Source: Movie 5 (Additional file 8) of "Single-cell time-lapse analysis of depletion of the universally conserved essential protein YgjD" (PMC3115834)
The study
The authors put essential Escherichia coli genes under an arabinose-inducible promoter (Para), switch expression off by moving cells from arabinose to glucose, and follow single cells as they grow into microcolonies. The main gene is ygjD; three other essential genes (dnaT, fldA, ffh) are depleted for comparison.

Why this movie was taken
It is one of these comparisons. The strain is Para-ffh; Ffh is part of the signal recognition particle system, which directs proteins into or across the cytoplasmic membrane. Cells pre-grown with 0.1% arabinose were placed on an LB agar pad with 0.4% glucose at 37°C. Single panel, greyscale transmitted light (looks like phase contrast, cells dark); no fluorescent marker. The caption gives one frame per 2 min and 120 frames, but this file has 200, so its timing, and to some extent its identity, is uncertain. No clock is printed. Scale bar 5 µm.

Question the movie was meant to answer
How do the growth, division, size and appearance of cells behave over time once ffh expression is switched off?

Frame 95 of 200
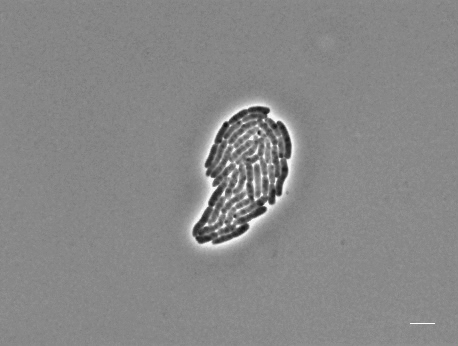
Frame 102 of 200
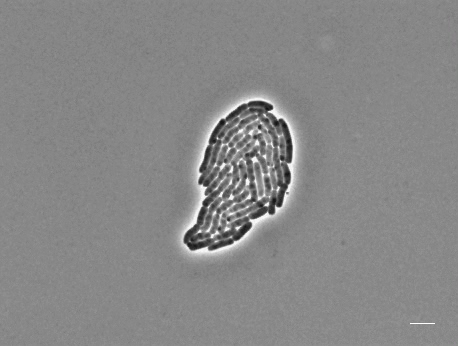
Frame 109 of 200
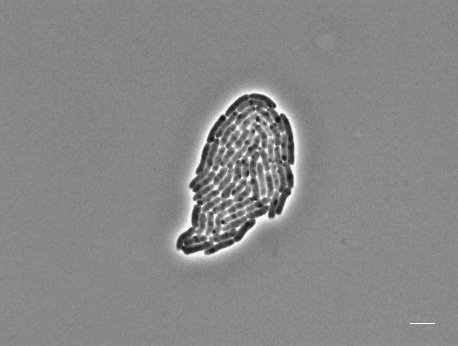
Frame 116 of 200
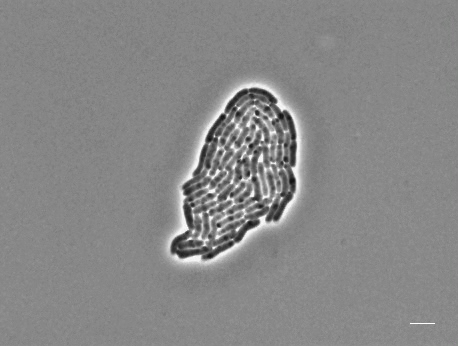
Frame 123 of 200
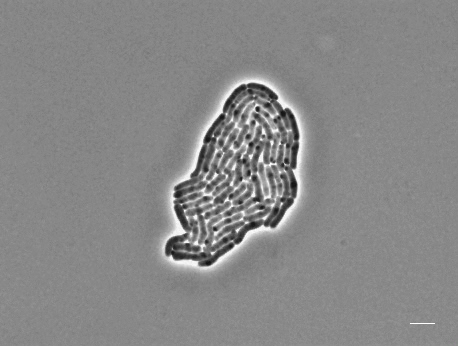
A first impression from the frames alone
Compact phase-dark inclusions appear as growth slows and are not cleared. Seen: discrete dark spots are rare at frame 86, present in several cells by frames 95-109 and in most interior cells by 143-200. They keep their place within a cell, and cells are often wider around them. Established: losing SRP can leave hydrophobic membrane proteins in the cytosol and trigger the heat shock response. Aggregates collect in nucleoid-free regions. Inference: these are solid deposits of mistargeted membrane protein. The earlier notes report that wild type and two other slowing strains lack them, so they may mark Ffh loss rather than slow growth.

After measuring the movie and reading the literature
Ffh-starved bacteria fill with dark clumps
When one colony of E. coli lost Ffh, a protein that guides newly made proteins to the cell membrane, small lasting dark clumps appeared inside most measurable cells (19 of 22 at the end), as the authors' own movie caption already reports.

Ffh is the protein part of the bacterial signal recognition particle, which brings ribosomes making membrane proteins to the cytoplasmic membrane. What this movie cannot test should come first: it shows one colony, there is no second ffh movie or arabinose control of this strain, and nothing marks protein, chaperone or DNA.

The observation itself holds. Early cells look even inside. Small dark bodies appear from about frame 91 and become common by 109-130. Among interior cells that could be cleanly separated, 0 of 9 had a detected body at frame 86, 4 of 14 at 109, 11 of 15 at 144 and 19 of 22 at 200; a stricter detector gives 17 of 22 at the end. Counting every segment gives 61 of 65, but some of those are merged cells.

"Not cleared" is partly right. From frame 150, 105 of 122 bodies could be followed to frame 200, or 83 of 122 with tighter linking, against 9% and 1% for non-spot starts. From frame 110 tight linking keeps only 8 of 47, so early persistence is not established. Cells are wider at the bodies, perhaps partly optically.

Growth slows from about frame 100, as the bodies appear; the order of cause is unknown. The late colonies of wild type (0 of 122), ygjD (0 of 86) and TB84 (0 of 23) lack them, though the last two slow strongly. TB84 does show a transient 13 of 64 at frame 100, which vanishes with the stricter detector. Intact DnaT-depleted filaments lack bodies, but dying ones contain dark granules. FldA-depleted cells lyse and are a poor comparison. Two measurements went against a simple reading: a contrast-normalised detector was weak and fell late, and overall contrast rises late.

The most likely explanation is aggregated protein, probably including undelivered membrane proteins. This is inferred from SRP biology. Membrane whorls, storage granules and locally condensed cytoplasm remain possible. Placement by nucleoid exclusion, known for aggregates in other E. coli, was not tested.

The finding is not new. This movie's caption says that depletion "resulted in visible intracellular aggregates, followed by elongation and cell lysis". The one figure of the experiment, S3B, shows only size at division; S8 and Figure 1 contain no ffh cells. Lysis is not evident at frame 200. Only counts and timing are added, so interest is low.

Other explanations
1. General growth arrest or stress (about 0.08). For: onset coincides with slowing; TB84 has a transient 13 of 64 at frame 100. Against: TB84 returns to 0 of 23 and ygjD is 0 of 86 while slow.
2. Polyphosphate, glycogen or other storage granule (about 0.06). For: dense granules can look alike. Against: no known reason for strain specificity; chemically untested.
3. Membrane whorls, or cytoplasm condensed by envelope damage (about 0.1). For: late cells are ragged and darker; dying dnaT filaments show granules. Against: first spots are discrete in growing, otherwise normal cells. Not excluded.
4. Focus, halo or overlapping cells (about 0.02). For: false hits at borders, late contrast rise. Against: interior-only counts and tracking against a null.
5. Wrong movie identity (about 0.03). For: 200 frames, caption says 120; little lysis. Against: different colony from TB84; aggregates match the Ffh caption; division timing roughly suits Figure S3B at 2 min per frame.

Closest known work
PMC3115834 (source, opened): nearest; same movie and aggregates, stated in the caption, not counted or identified. Left as new: counts, timing, partial tracking.
PMC7844537 (opened by keyword): SRP loss and suppressors in E. coli; immunoblots separate targeted from aggregated GFP-fused inner-membrane proteins, including in Ffh-depleted HDB51. Same cause; biochemical, no phase-contrast time lapse.
PMC2817740 (opened by keyword): Ffh- and FtsY-depleted cells, fractionation; no inclusions in the passages read.
PMC3866087 (opened by keyword): states that SRP-SR minimises aggregation of inner-membrane proteins; no inclusion imaging.
PMC3636022 (opened by keyword): IbpA-marked aggregates in nucleoid-free poles, and phase-contrast-visible ones in ageing wild type. Same look; different cause.
PMC8510551 (opened; no match for ffh, ftsY or aggregates).
PMC3039323 (Wickström 2011, SRP depletion): could not be opened; a lead only.

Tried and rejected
Centre-minus-ring contrast over the whole colony: halo and fragmentation gave similar densities at all times. Hessian detector with 9-px border margin: border false positives; replaced by 16 px. Contrast-normalised threshold: weak, went against the raw trend late. Unfiltered segment fraction: inflated by merged cells; replaced by single-cell segments. Three-pixel-only tracking: repeated at 2 px with a null, which narrowed the persistence claim. Swap with the TB84 movie: rejected. Pole versus midcell placement, inheritance at division and disappearance of individual spots were not measured.

